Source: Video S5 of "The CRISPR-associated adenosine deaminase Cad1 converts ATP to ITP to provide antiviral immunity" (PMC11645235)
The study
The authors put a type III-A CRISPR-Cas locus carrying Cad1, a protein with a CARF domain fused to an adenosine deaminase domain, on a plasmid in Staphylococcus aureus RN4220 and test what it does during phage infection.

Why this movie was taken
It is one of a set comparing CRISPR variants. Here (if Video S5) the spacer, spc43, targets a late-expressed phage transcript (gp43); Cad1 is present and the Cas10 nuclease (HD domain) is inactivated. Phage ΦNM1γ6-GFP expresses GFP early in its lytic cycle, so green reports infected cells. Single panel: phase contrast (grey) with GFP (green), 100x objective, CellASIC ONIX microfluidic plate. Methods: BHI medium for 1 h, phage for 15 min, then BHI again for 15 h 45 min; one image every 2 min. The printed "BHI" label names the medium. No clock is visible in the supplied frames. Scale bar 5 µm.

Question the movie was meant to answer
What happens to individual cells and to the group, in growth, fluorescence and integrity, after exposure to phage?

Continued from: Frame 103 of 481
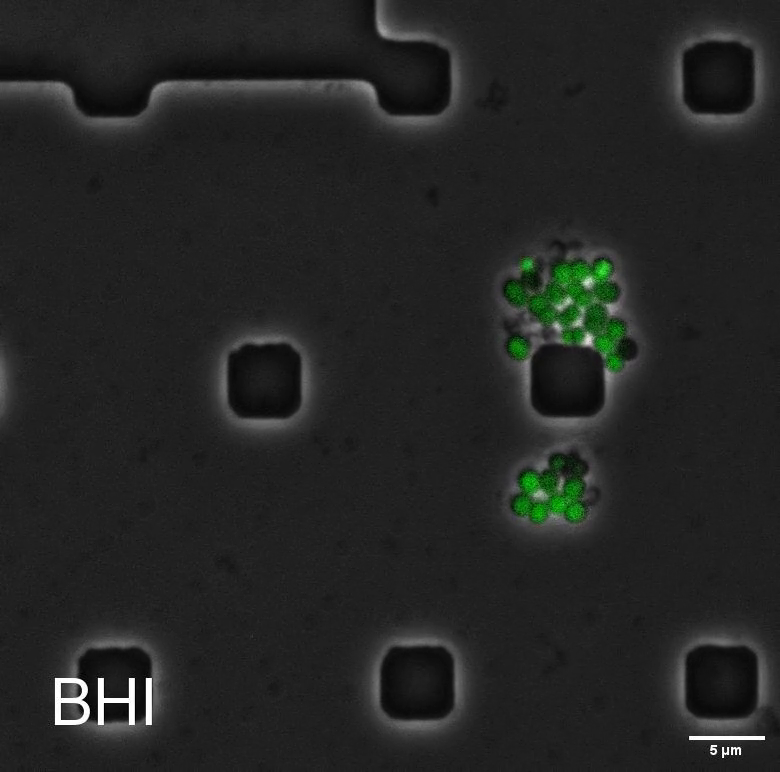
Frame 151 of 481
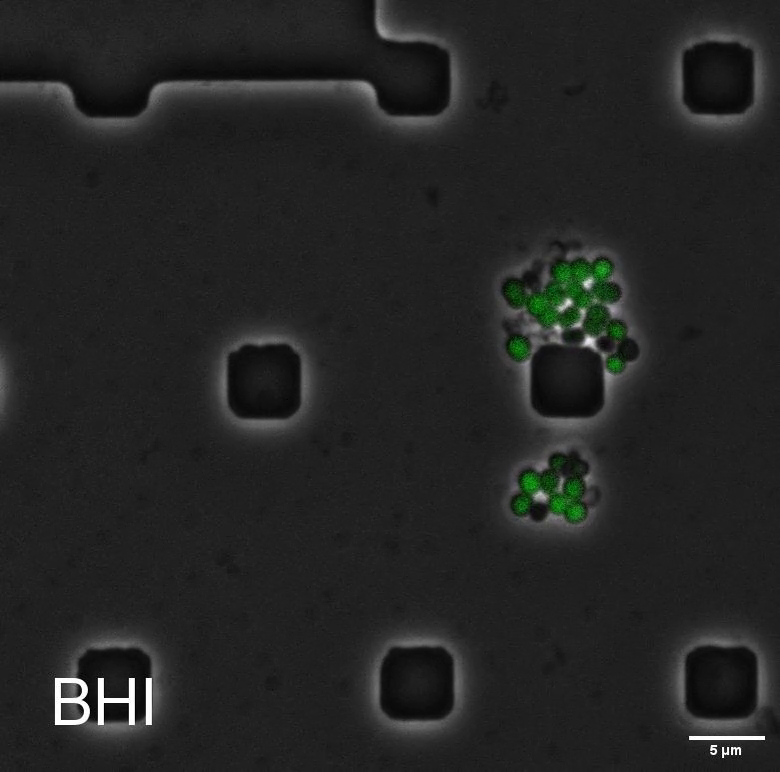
A few stalled cells are still failing one by one, while most remain intact 240 minutes after phage arrived, and they fail in different ways. The two-halved cell against the pillar loses GFP gradually, to about a third by 256 minutes and nearly all by 300, leaving a dark oval body; its envelope probably became slowly leaky. The neighbour of the right-edge sister instead empties within 2 minutes, at about 300, and a cell at the bottom of the lower group flares at 284 and is dark by 292. The flare probably comes from contraction concentrating its GFP before the envelope opens.

These bodies stay phase-dark at first, so they probably lose soluble protein while keeping denser contents and much of their wall. This could be delayed phage lysis or the collapse of an energy-starved cell. The upper-right cell I suspected would fail has survived, and the bright spot at the upper left vanishes at about 284.

The enlarged cell in the left part of the pillar cluster resolves into two attached bodies, each with its own GFP peak, and the left-edge cell lengthens. Some infected cells therefore still partition, very slowly and without separating. The right-edge sister remains dark and undivided, and group growth has not resumed: the infection is contained but there is no visible recovery.

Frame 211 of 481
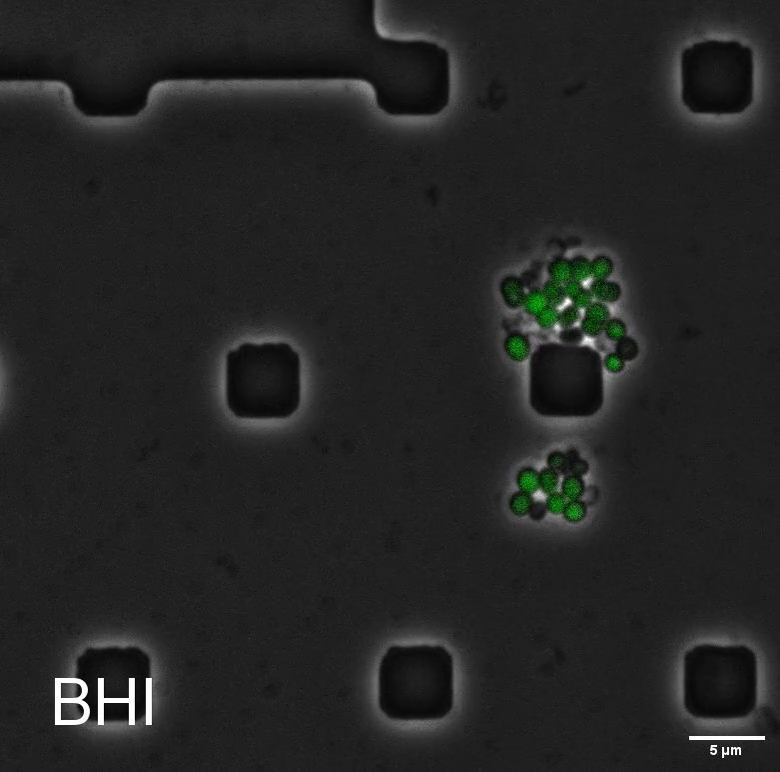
The stall holds: no cell separates into daughters and no further GFP-positive cell clearly bursts in these two hours, to 360 minutes after phage arrived. Among the dead, the collapsed neighbour of the right-edge sister fades from a dark body to grey debris within about 10 minutes, and the dark body at the upper left breaks down more gradually by about 380 minutes of movie time. Their dense contents are probably escaping as phage endolysin or the cells' own wall hydrolases keep cutting the wall. The body against the pillar stays dark, so corpses decay at different rates.

A few infected cells keep changing shape. The swollen central-right cell resolves into two joined lobes by about 380 to 400 minutes, and the left-edge cell develops a waist. These are probably divisions begun but not completed, so the stall acts on growth and separation more than it freezes every cell.

Many survivors lose GFP, suggesting little net synthesis, although bleaching could contribute. Two brighten instead: a cell in the left part of the pillar cluster, by about a third over the interval, and late on the upper lobe of the central-right pair. The right-edge sister stays GFP-negative and undivided, and its body slowly pales, so it may be losing contents. With nutrients available, this long stall fits Cad1 depleting ATP, but intact cells may not be viable.

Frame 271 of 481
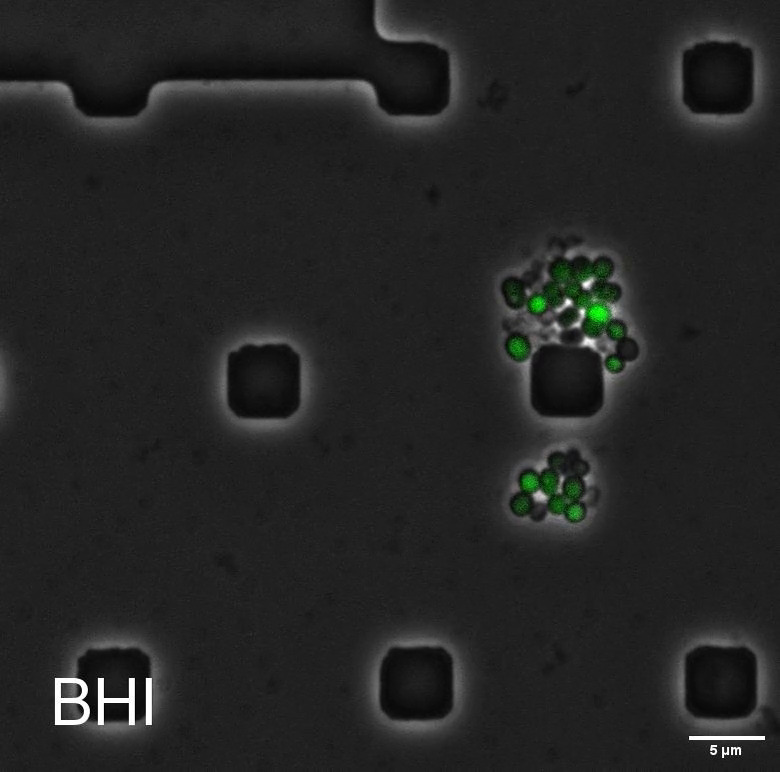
The stall persists, but two cells fail or brighten in different ways. In the left part of the pillar cluster, both halves of the pair contract and flare together at about 470 minutes. The lower half loses all its GFP by 472 and decays to grey debris, so its envelope has opened. The upper half stays a small, bright, intact body. Its peak GFP rises by about a third in one 2-minute step while its total rises much less, so lost turgor probably concentrated protein already made. Because both halves contracted before the lower one opened, the burst itself was not the trigger.

The upper body of the central-right pair behaves differently. It brightens steadily through the interval without shrinking, and the pair's total GFP nearly triples, more than contraction can explain. The simplest reading is that this cell is making GFP again, so phage gene expression, and the ATP it needs, is not shut off everywhere. It is not group growth.

Most survivors fade and do not separate, and the right-edge sister stays GFP-negative. The dead cell at the bottom of the lower group pales as its contents escape. Eight hours after phage arrived, infection remains contained without visible recovery.

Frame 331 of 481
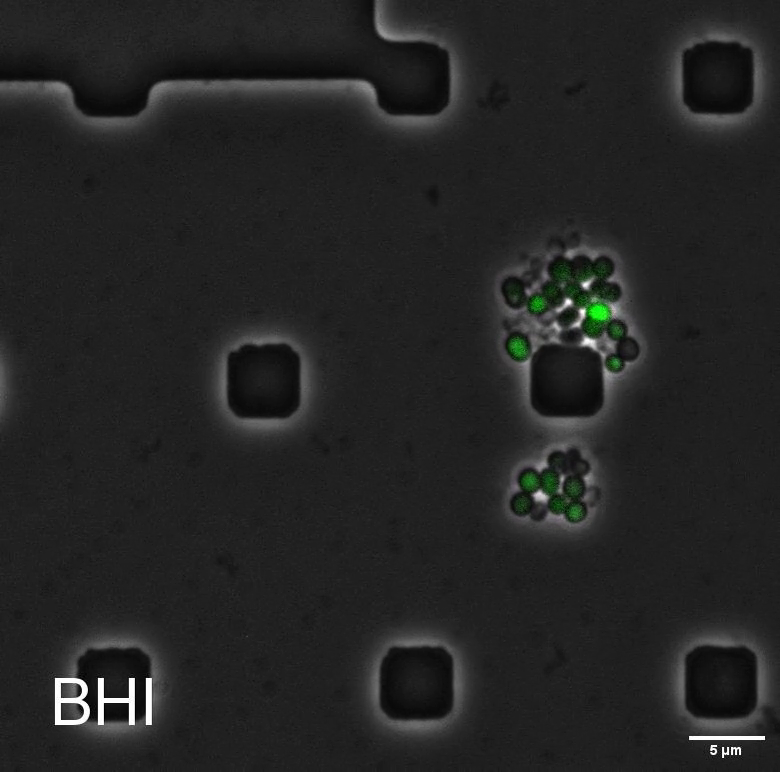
The stall continues: over these two hours, to ten hours after phage arrived, no cell clearly separates, bursts or newly lights up. Most survivors dim, the top of the pillar cluster by a quarter to a half, as expected from little new synthesis plus bleaching or slow proteolysis. The cell at the pillar's left corner does not follow them: its GFP creeps upward, so some cells may still make a little reporter.

Two bright bodies now diverge. The contracted one on the left dims by about a third without losing its outline, which fits existing GFP, concentrated by shrinkage, slowly bleaching or leaking. The upper body of the central-right pair brightens a little further and then saturates the display, so it keeps a large pool of GFP while its neighbours fade.

The ghosts at the pillar cluster's top thin and separate, as their walls probably continue to degrade. The right-edge sister remains GFP-negative and undivided in fresh medium, and its interior has become as pale as the medium around it. Several GFP-positive survivors pale in the same way while others stay phase-dark, so many intact outlines are probably losing dense contents. The sister is therefore probably dormant or dead rather than a protected, growing survivor. Containment holds, but viability remains unproven.

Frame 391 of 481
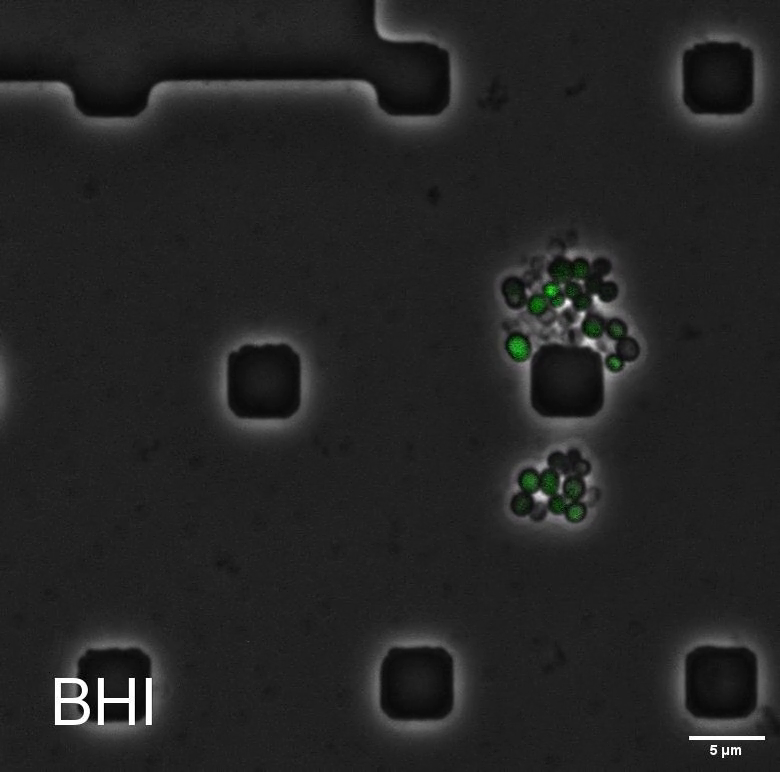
The stalled population is still losing cells slowly, ten to twelve hours after phage arrived, with no regrowth. The intensely fluorescent upper body of the central-right pair loses all its GFP between 660 and 662 minutes and its body fades soon after, while its partner stays intact and fluorescent. Having accumulated GFP for hours and then opened within one frame, it may have resumed the phage programme through to late lysis; wall failure in a weakened cell is the alternative.

A cell beside the contracted one on the left brightens from about 690 minutes, and by 780 it is a small, very bright body touching a dimmer one. Together they hold about two and a half times the earlier GFP, so contraction alone is not enough and some new synthesis is likely. The contracted cell itself persists. A cell at the cluster's top brightens in one step at about 708, more like a contraction.

At the cluster's upper right, one cell loses its remaining GFP between about 668 and 672 minutes but keeps a phase-dark body; two nearby were already faint and fade further. A suddenly leaky membrane could explain the abrupt loss, which bleaching could not. The dark corpses beside the pillar break down to debris by about 720.

The lower group barely changes and the right-edge sister stays GFP-negative. Delayed collapse shows that containment does not guarantee survival.

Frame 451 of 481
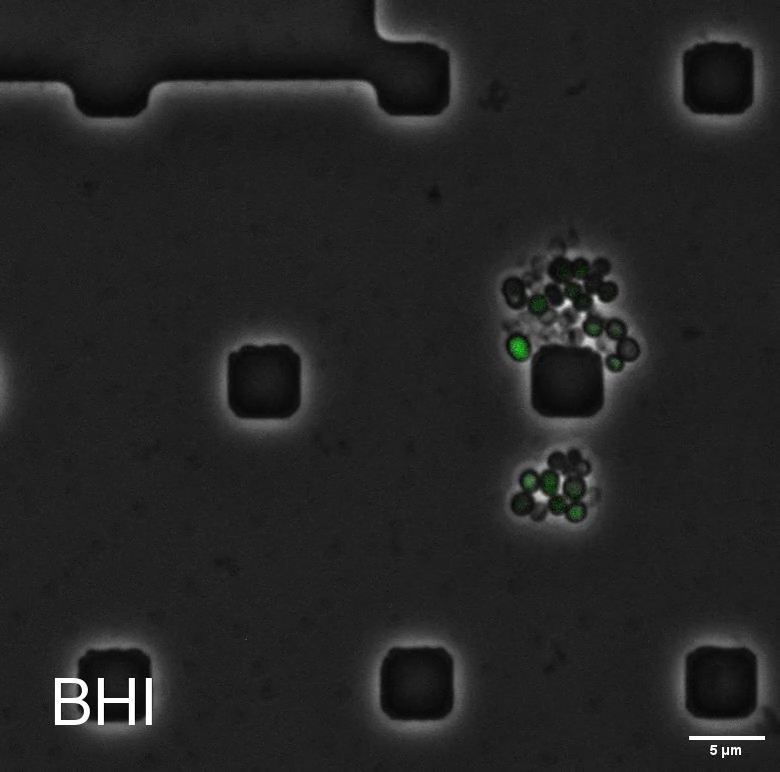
The stall continues from 12 to 14 hours after phage arrived, with one more delayed failure and no regrowth. The small, very bright body in the left part of the pillar cluster holds its GFP until about 874 minutes and loses all of it by 878. The dimmer body touching it starts to fade at the same moment but takes about 20 minutes to empty, and together they leave an oval, phase-dark remnant. The shared onset suggests two halves of one cell, perhaps with a septum that let the second half leak more slowly. The remaining dense body points to leakage of soluble protein rather than complete bursting. This supports the idea that strong brightening often precedes failure.

The cell at the pillar's left corner stays strongly fluorescent and is slightly brighter than two hours ago, so a strong signal alone does not predict imminent collapse. Most other survivors dim gradually without losing their outlines, as expected from little synthesis plus bleaching or slow proteolysis, though many interiors have paled. The upper-right cells that lost GFP earlier remain phase-dark, so losing the reporter need not mean the wall has broken down. No cell separates or newly lights up, and the right-edge sister stays GFP-negative, its body paler still. Phage spread is contained, but the cells show no recovery.

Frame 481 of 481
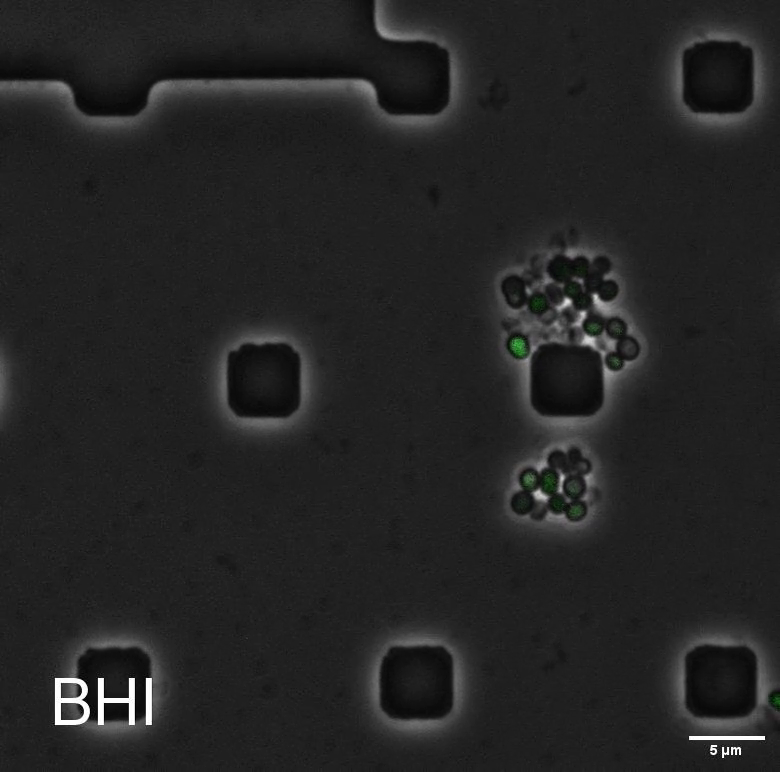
The stall holds to the end, 15 hours after phage arrived: no cell in either group separates, bursts completely or clearly lights up in this last hour. The bright cell at the pillar's left corner, one of the steadiest survivors, loses more than a third of its GFP in a single 2-minute step at about 922 minutes. It shrinks and pales inside, then holds the lower level. No other cell drops at that moment, so its envelope probably leaked briefly without bursting. Most other survivors keep their outlines and dim slowly, consistent with little GFP synthesis plus bleaching or slow proteolysis. The recent oval remnant pales by the end, probably as its dense contents leak out.

A GFP-positive cell appears beside the lower-right pillar only in the last 4 minutes and shifts from one frame to the next. It was probably carried in by flow, so it does not show new infection or growth here.

Overall, nearly every cell was infected, a minority lysed early, others failed hours later, and the rest kept their outlines without growing into a larger group. That fits Cad1 stopping host and phage together by depleting ATP, at the cost of the infected cell's growth, though a few cells still swelled, partitioned or made more GFP. Without ATP measurements, a matched Cad1-free control or a regrowth test, neither the cause nor survivors' viability is settled.

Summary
These *S. aureus* cells grew and divided in BHI until phage arrived at about 60 minutes (frames 1–31). ΦNM1γ6-GFP then entered cells and made early GFP, visible from about 78 minutes. By 94 minutes nearly the whole group was positive. In published work, the late gp43 transcript triggers Cas10 to make cyclic oligoadenylates, and these switch on Cad1, which converts ATP to ITP (PMC12669630). With Cas10's nuclease inactivated, protection should rest largely on Cad1, acting after GFP is already made. From about 100 to 142 minutes, seven cells lost their contents one at a time, probably through phage lysis. Losses then became rare, though scattered failures continued until about 880 minutes, and one survivor lost part of its GFP at 922. Most infected cells kept their outlines without separating into daughters to 960 minutes, while GFP slowly declined and many interiors paled. The stall was incomplete: a few cells swelled, partitioned into joined halves or gained GFP. This fits energy depletion restraining host and phage together, although no molecule in that pathway was observed.

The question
The movie answers partly. It shows the fates clearly: group growth stops, nearly every cell becomes GFP-positive (frames 43–48), a minority lyse early (frames 52–72), a few fail hours later (frames 103–451), and most keep their outlines to frame 481. The group neither collapses nor regrows. No clear second wave of infection appears, but so few cells remained unlit that spread was barely tested. In another movie of the set (MMC3, strain not stated in the file), GFP appears and the first cells lyse at similar times, but GFP-positive area falls by more than four fifths between 102 and 204 minutes, against about a sixth here, and no GFP-positive cell is left by 660. Persistence here is therefore unusual, but without MMC3's genotype the movie cannot show that Cad1 caused it. With a related effector, Cat1, activated early in infection, infected cells likewise arrested while some lysed (PMC12162218). The movie also cannot show whether intact cells are alive or whether the burst cells released infectious phage.

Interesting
1. Some stalled cells brighten strongly before failing, by two routes. One left-hand pair flares within 2 minutes at about 470 minutes with little gain in total GFP, as expected if lost turgor concentrates it. The central-right body brightens for hours (about 420 to 580 minutes), with its pair's total GFP rising about threefold, and then empties at 662; another, at about 690 to 780 minutes, gains about two and a half times and empties at 878. Those two probably made new GFP, so phage expression may escape the stall; I am moderately sure. Measure single-cell ATP and late phage transcripts, with a permeability dye and endolysin-mutant phage.

2. Several infected cells keep enlarging after division stops: the cell at the pillar's left corner gains about a fifth in area between 118 and 204 minutes, and at least three others lengthen and form two joined lobes that never separate. Wall growth and septation may outlast daughter separation, or weakened walls may stretch; I am fairly sure of the shapes, not the cause. Label new wall with fluorescent D-amino acids and measure ATP in single cells.

3. The right-edge sister stays GFP-negative and undivided for 15 hours, although its neighbour was infected, and its body slowly pales until it is no longer phase-dark inside. It is probably dormant or dead, or was blocked before early expression; I am sure of the behaviour, not the cause. Track labelled phage, and use viability dyes and a phage-free control.

